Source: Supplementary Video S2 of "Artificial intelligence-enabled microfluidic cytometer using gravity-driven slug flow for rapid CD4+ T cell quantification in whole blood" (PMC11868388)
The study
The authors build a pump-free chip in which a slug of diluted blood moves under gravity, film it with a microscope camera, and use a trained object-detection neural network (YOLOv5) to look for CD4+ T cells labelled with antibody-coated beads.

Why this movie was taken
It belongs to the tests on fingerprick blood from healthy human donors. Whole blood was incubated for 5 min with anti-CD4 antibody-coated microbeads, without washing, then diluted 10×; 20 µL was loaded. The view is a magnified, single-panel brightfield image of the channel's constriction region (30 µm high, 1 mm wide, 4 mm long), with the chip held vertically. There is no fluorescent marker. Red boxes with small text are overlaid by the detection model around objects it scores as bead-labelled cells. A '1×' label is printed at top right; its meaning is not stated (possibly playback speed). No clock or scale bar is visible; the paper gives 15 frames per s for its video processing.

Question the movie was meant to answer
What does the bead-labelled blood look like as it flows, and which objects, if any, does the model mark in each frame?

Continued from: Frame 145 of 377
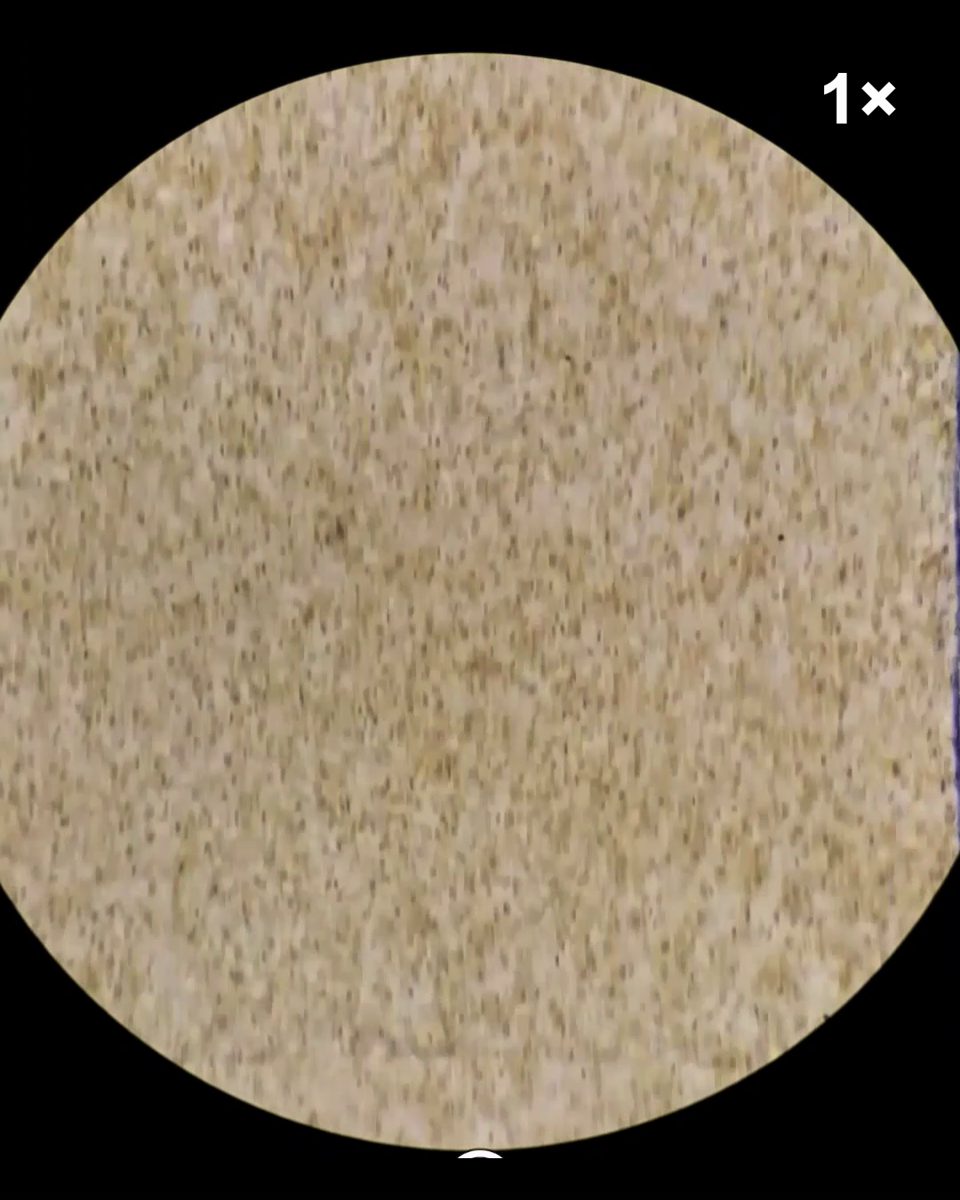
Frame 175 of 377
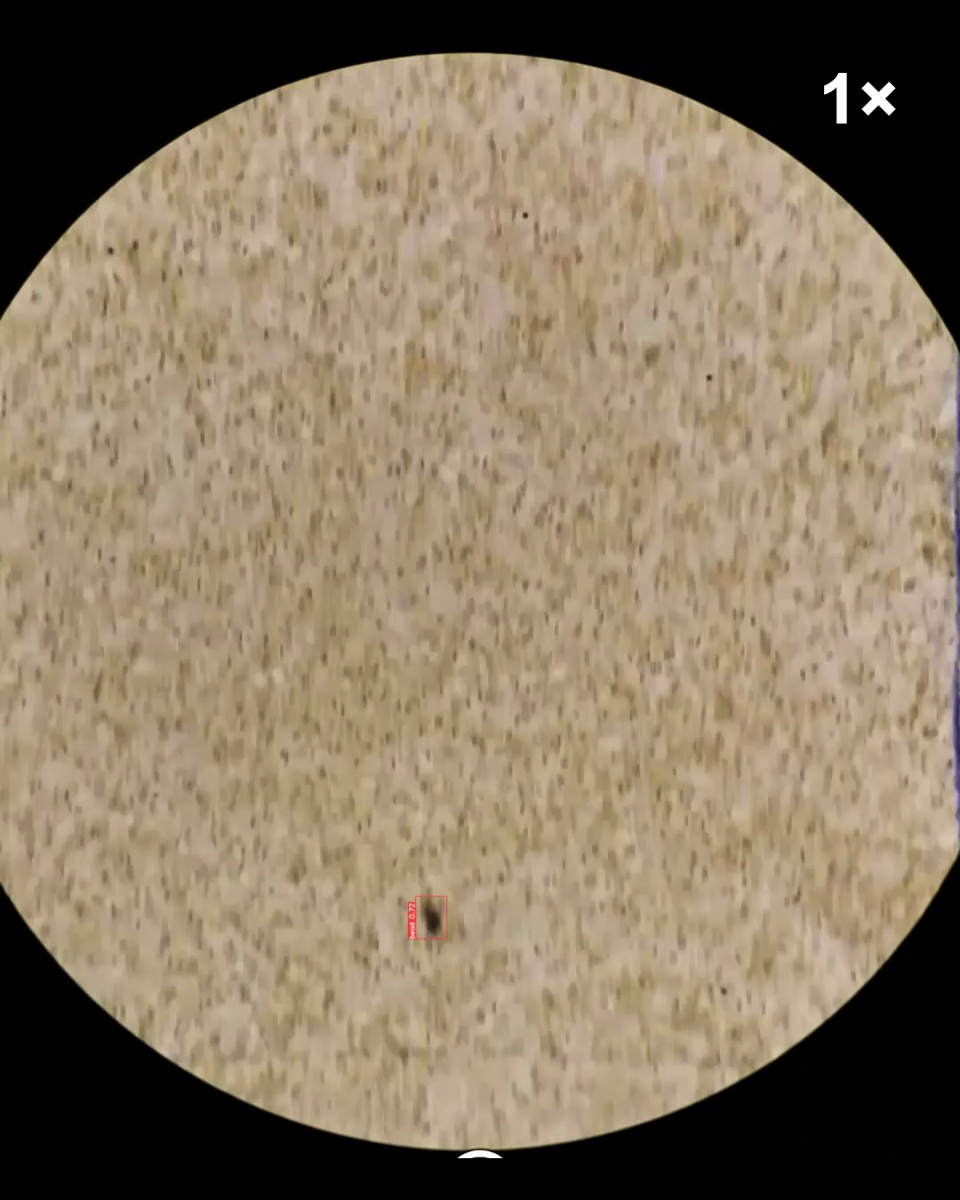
The flow ends the gap with five boxed bodies in quick succession, at least four of them bulky enough to be candidate CD4+ cells, within the uneven spacing expected of random arrival. The first two are each followed through four new images from upstream to near the downstream edge, keeping their lanes at a nearly even pace. A small smudge on the side opposite the wall is then boxed once, with only 0.52. The last two run in neighbouring lanes: a small, pale one that gains its box only at its third sighting, and the current candidate (0.72), which enters behind it and travels about 1.5 times as fast. This last body is large, dark and elongated, fitting several beads on one cell, though a bead clump or monocyte remains possible.

Compact, probably free beads pass unboxed at several speeds, each at a steady pace. The bulky bodies outrun them roughly three- to sixfold, and different depths still explain this best. The red cells stay evenly crowded, so delivery continues without a jam.

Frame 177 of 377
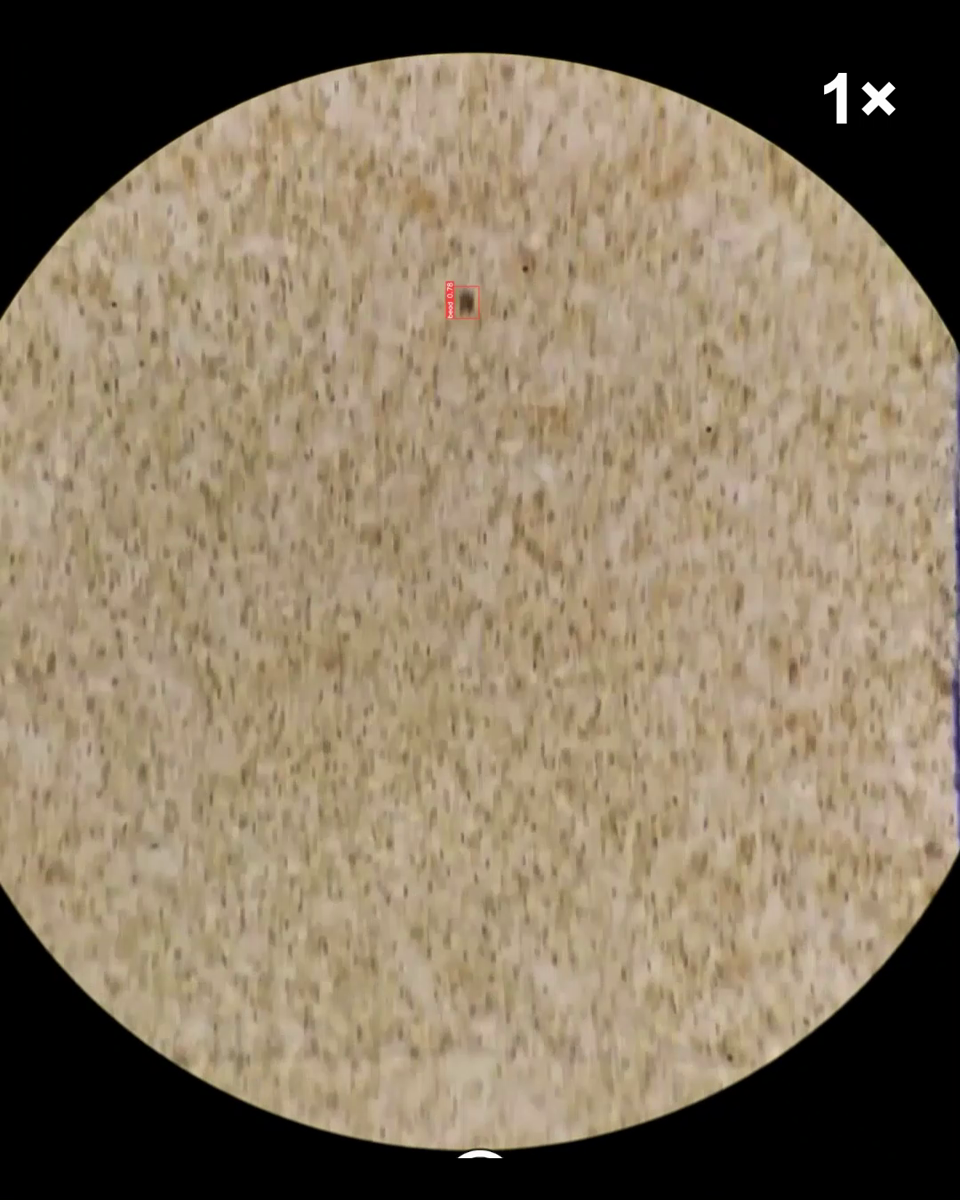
The flow swaps one candidate CD4+ cell for another. The large, elongated body leaves past the downstream edge, and a new one (0.78) is boxed upstream in a neighbouring lane. It cannot be the same cell, since everything else moves downstream. It looks more compact and paler, perhaps because it carries fewer beads or lies out of focus. Its identity is as uncertain as the others'.

To leave and to arrive, both bodies must have crossed at least about a fifth of the field, while three compact, probably single beads in widely separated lanes each advance only about a twentieth. A fourth, near the downstream edge, goes slightly farther. Such similar speeds suggest that the three share a slow layer near one of the channel's broad faces. With the chip vertical, gravity acts along the flow, so settling across the depth probably did not put them there.

Frame 176 repeats 175, so that pause is in the recording and is not a flow stoppage.

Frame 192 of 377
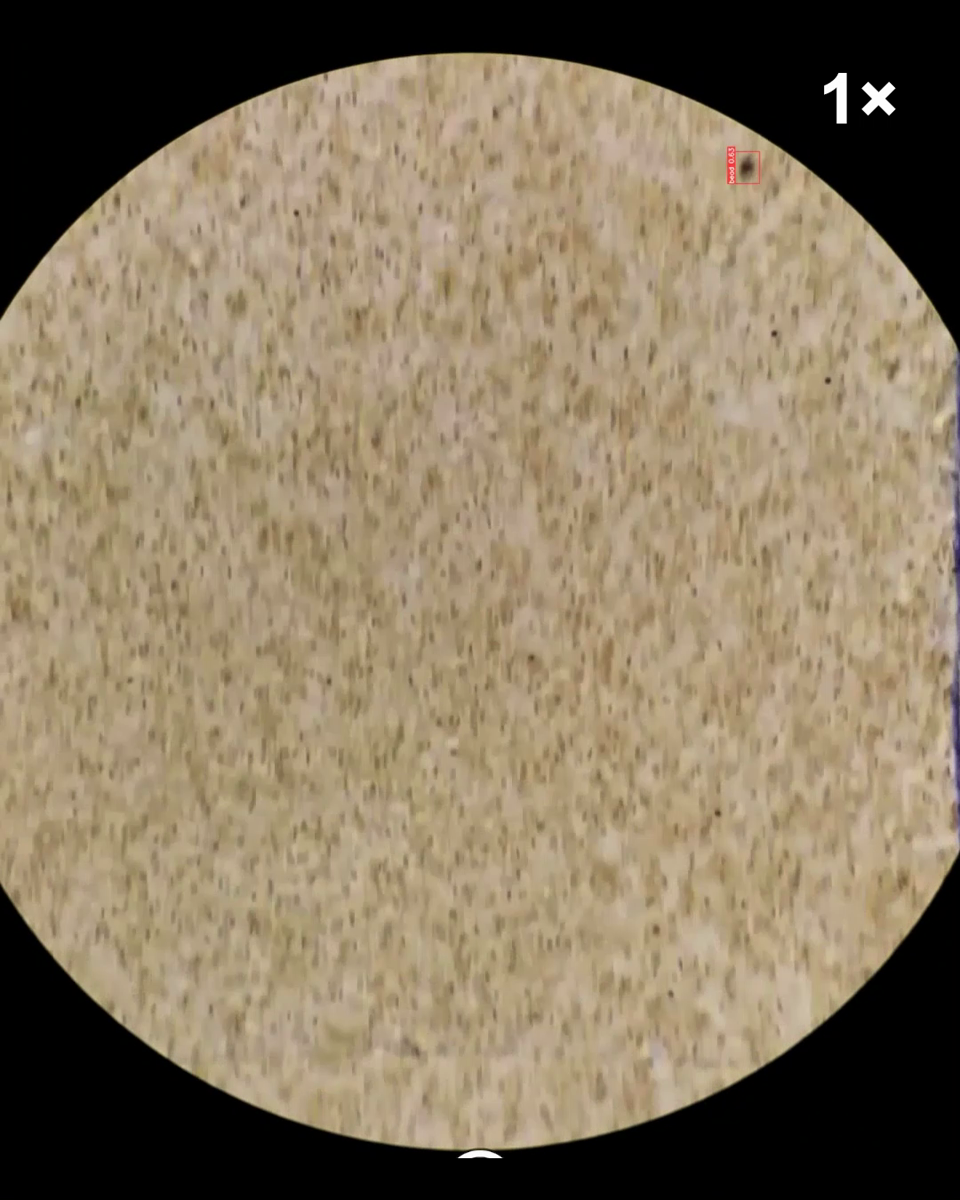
The flow carries three candidate CD4+ cells through well-separated lanes. The candidate already in view stays boxed from upstream to near the downstream edge, keeping its lane at a nearly even pace before it leaves. Another is then boxed on the side opposite the visible wall and followed downstream. The current candidate (0.63) has just entered toward the wall. Their lanes make them three different objects, though bead clumps or monocytes remain possible.

Two of the slow, probably free beads give a speed reference: they travel in step, each covering about a third of the field, which supports the shared slow layer. The first candidate outruns them roughly sixfold, the second about 4.5-fold. If the first rides near mid-depth, parabolic flow would place these beads only one to two micrometres from a broad face, with the second candidate somewhat off mid-depth. Two more beads have entered near the wall and move slightly faster than the slow pair. Red cells remain evenly crowded, with no sign of a jam.

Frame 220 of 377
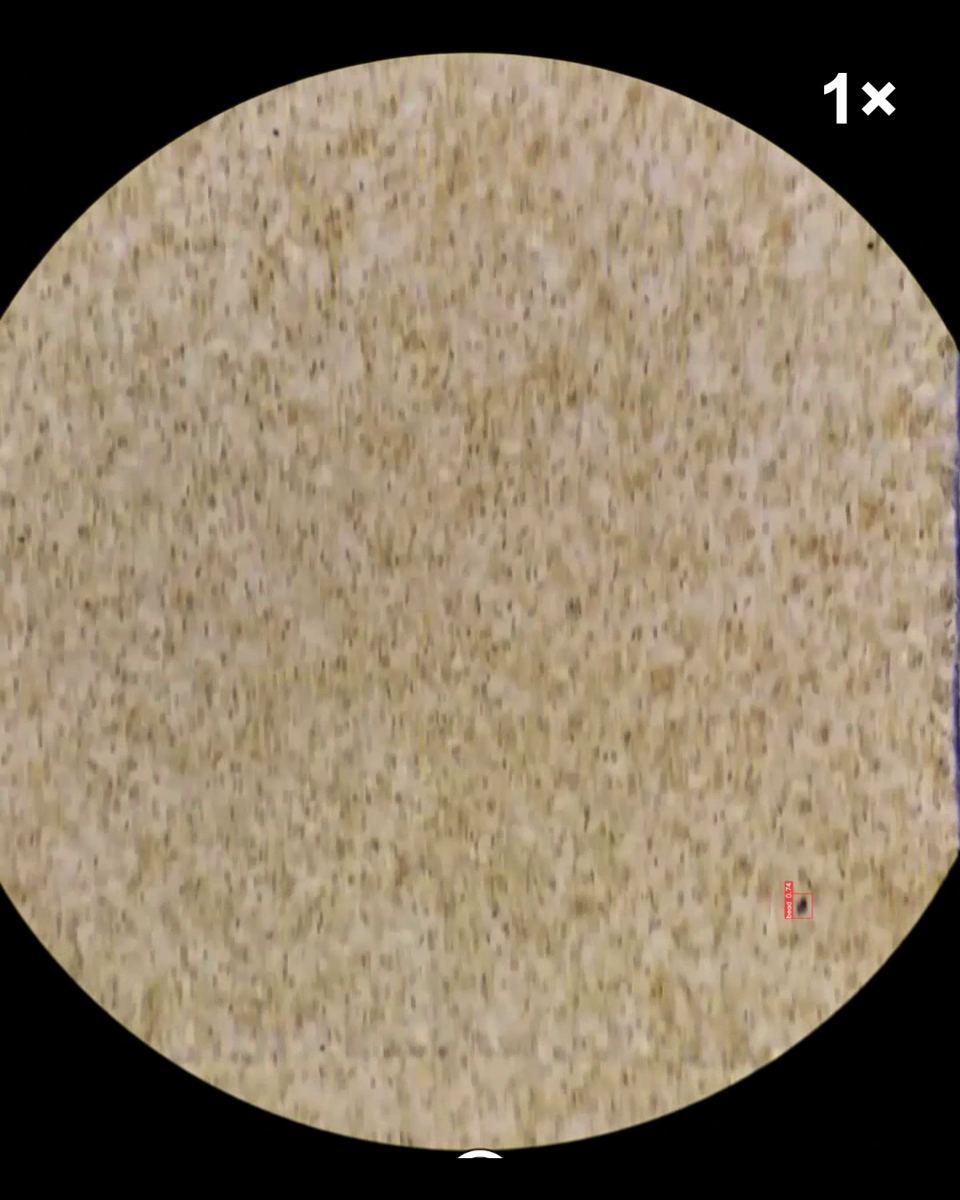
The flow brings three candidate CD4+ cells through the half of the channel nearer the visible wall, one after another. The body that had just entered crosses about half the field in its lane before leaving. The second is boxed in two successive images, covers over a quarter of the field between them and then runs on downstream without a box. The current one is darker, smaller and crisper, boxed in three images (0.77, 0.77, 0.74). It covers over half the field, but its second step is nearly twice its first; an image may be missing from the recording there, since no bead is sharp enough at that moment to show whether the flow itself changed. All could still be bead clumps or monocytes. A smudged body nearer mid-channel passes unboxed, about as fast as the candidates.

The two free beads near the wall travel at slightly different speeds, and the one that started behind overtakes the other partway down; the first candidate outruns both by four- to fivefold. These slow beads look sharp while the first two candidates look blurred and grey. The focal plane may therefore lie nearer the slow layer, with those candidates deeper in the channel. New compact specks have entered upstream, and red-cell crowding is unchanged.

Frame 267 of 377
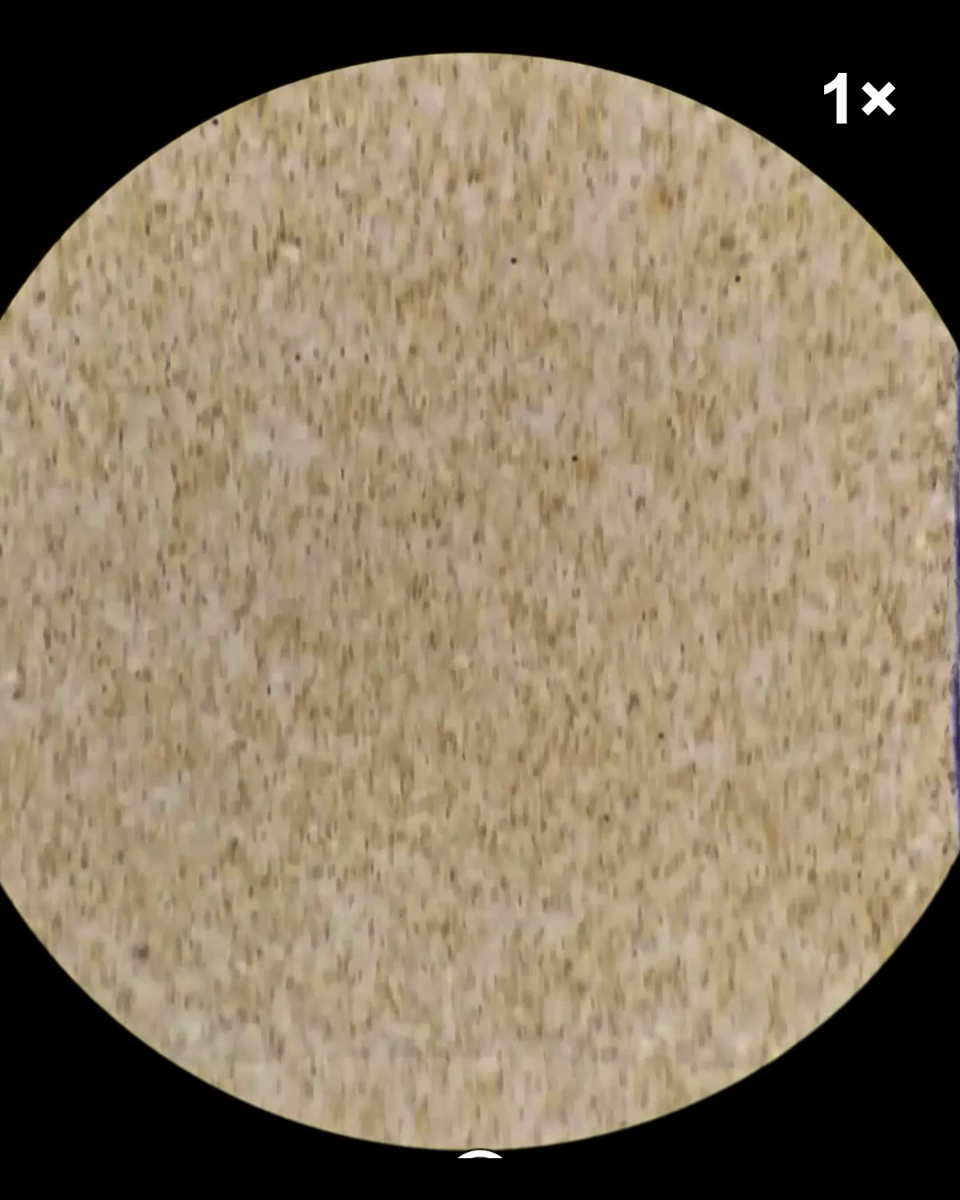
The flow brings a cluster of candidate CD4+ cells, a gap, then two more before the present lull, still compatible with random arrival. Three bodies are boxed together, two of them passing mid-field side by side in separate lanes and the third nearer the wall. Soon afterwards a small, faint box (0.52) appears at almost the same place as one of them. The first would have left by then at its pace, so this is a second, smaller body in that lane rather than a stall. A low-score box (0.56) at the wall marks no clear body and may be another false call.

After the gap, a large dark candidate is boxed upstream and a second, slightly slower one follows in a neighbouring lane. Both are boxed together in two successive images, so they are separate bodies; each holds its lane, and the second is followed to the downstream edge. Smudged outlines leave bead clumps and monocytes possible.

Three probably free beads, two near the wall, hold almost equal, steady speeds, arguing against a flow stoppage. Other beads run up to about 1.7 times as fast, probably at other depths. One compact speck is boxed once (0.52) and then travels on unboxed, so the model does occasionally score a probable single bead.

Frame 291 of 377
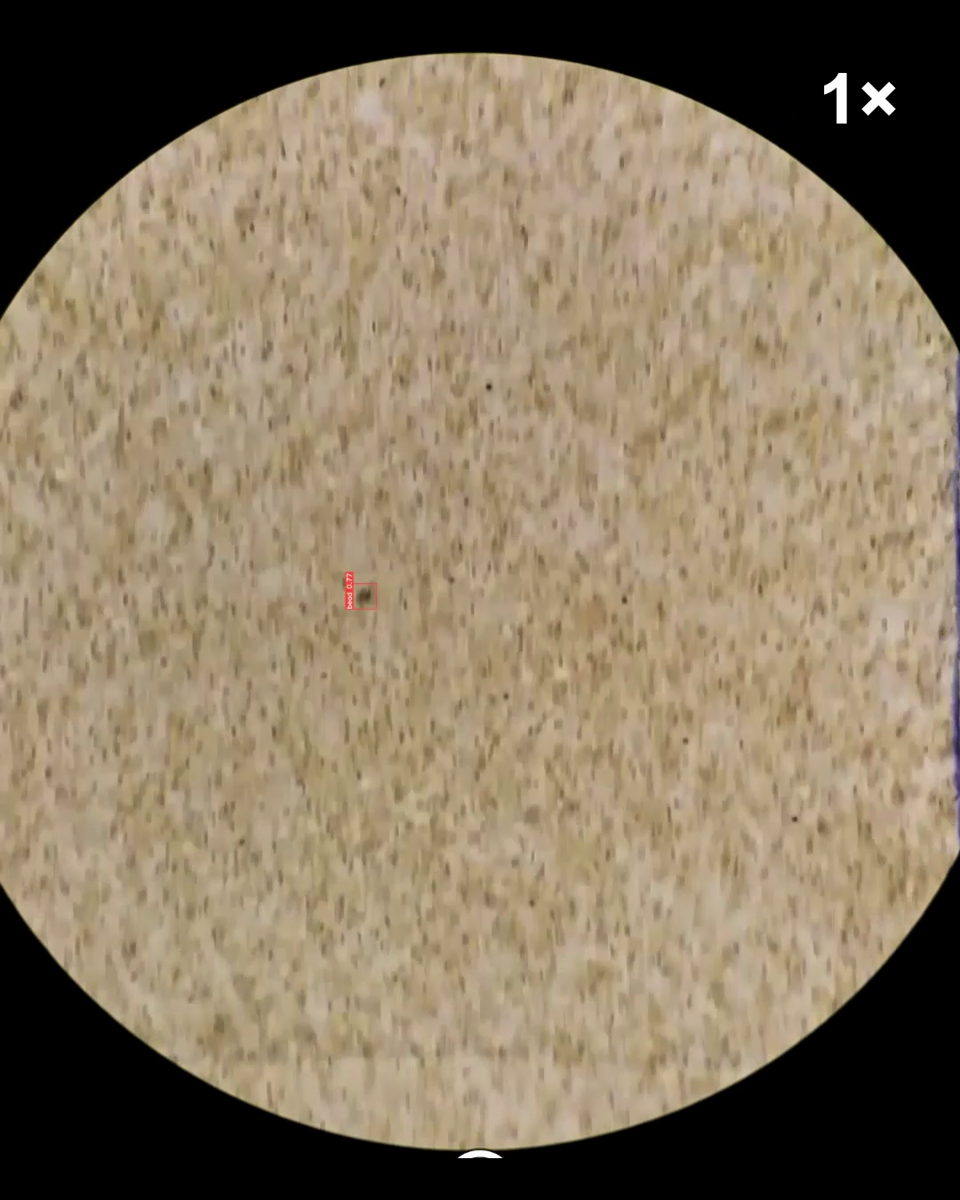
The flow carries four candidate CD4+ cells past in separate lanes. The first, a faint smudge, is boxed once (0.57) and runs on downstream unboxed. The second, on the side opposite the visible wall, is boxed in three images, crossing over half the field while two probably free beads cover about a tenth. The third passes mid-channel unboxed and is then boxed twice in its lane as it nears the downstream edge, so detection can recover a missed object. The current candidate (0.77), beyond mid-channel from the wall, is dark and lobed and has kept its box since it entered. It travels at roughly two-thirds the pace of the second and third, which fits a shallower depth. Bead clumps or monocytes remain possible for all four.

Beads in different lanes appear to pause together after the second candidate leaves, but the recording then holds single images for about twice the usual time. Counted from one new image to the next, each bead's advance is nearly constant, so the flow did not slow. No particle stops, and red-cell crowding is unchanged.

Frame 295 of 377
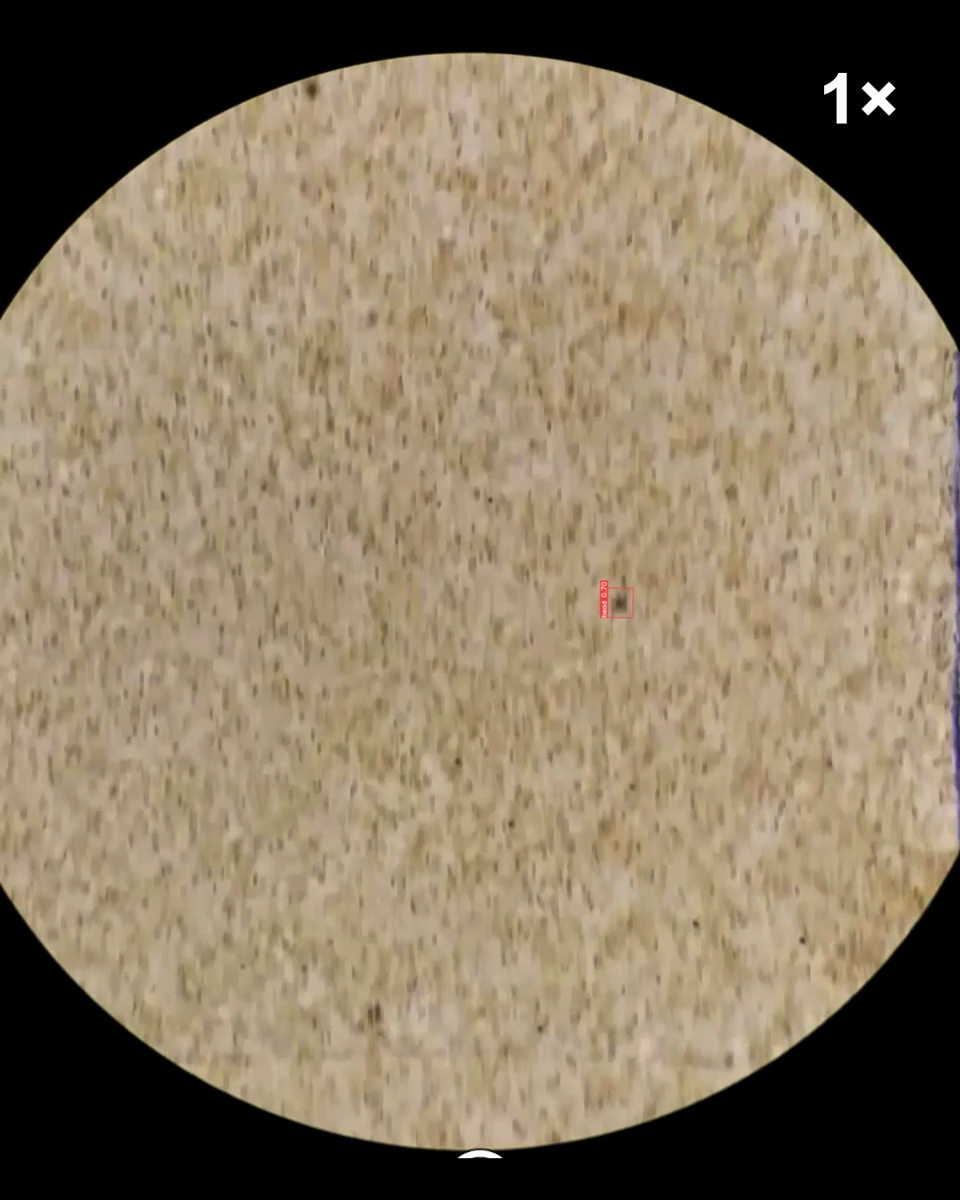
The flow carries two candidate CD4+ cells downstream at different speeds while a possible third arrives. The one boxed previously stays in its lane, is boxed again (0.71), and is almost certainly the dark, lobed body now near the downstream edge. It has lost its box there, so it went undetected without leaving. The second, nearer the visible wall, is boxed in both new images (0.80, then 0.70) and crosses about a quarter of the field between them. A dark body has just entered upstream, unboxed. Bead clumps or monocytes remain possible for all.

The compact, probably free beads fall into two speed groups about 1.5-fold apart and advance almost equally in both halves, so the flow itself is steady. Against the slower group, the first candidate runs about 3.5 times as fast and the second about 4.7 times, which fits different depths. The first candidate's last step is about 15% longer than the one before while the beads' are not, but its steps had been shortening until then. Tumbling of its lobes or small changes in depth could explain such wavering; a lasting drift toward mid-depth is not shown.

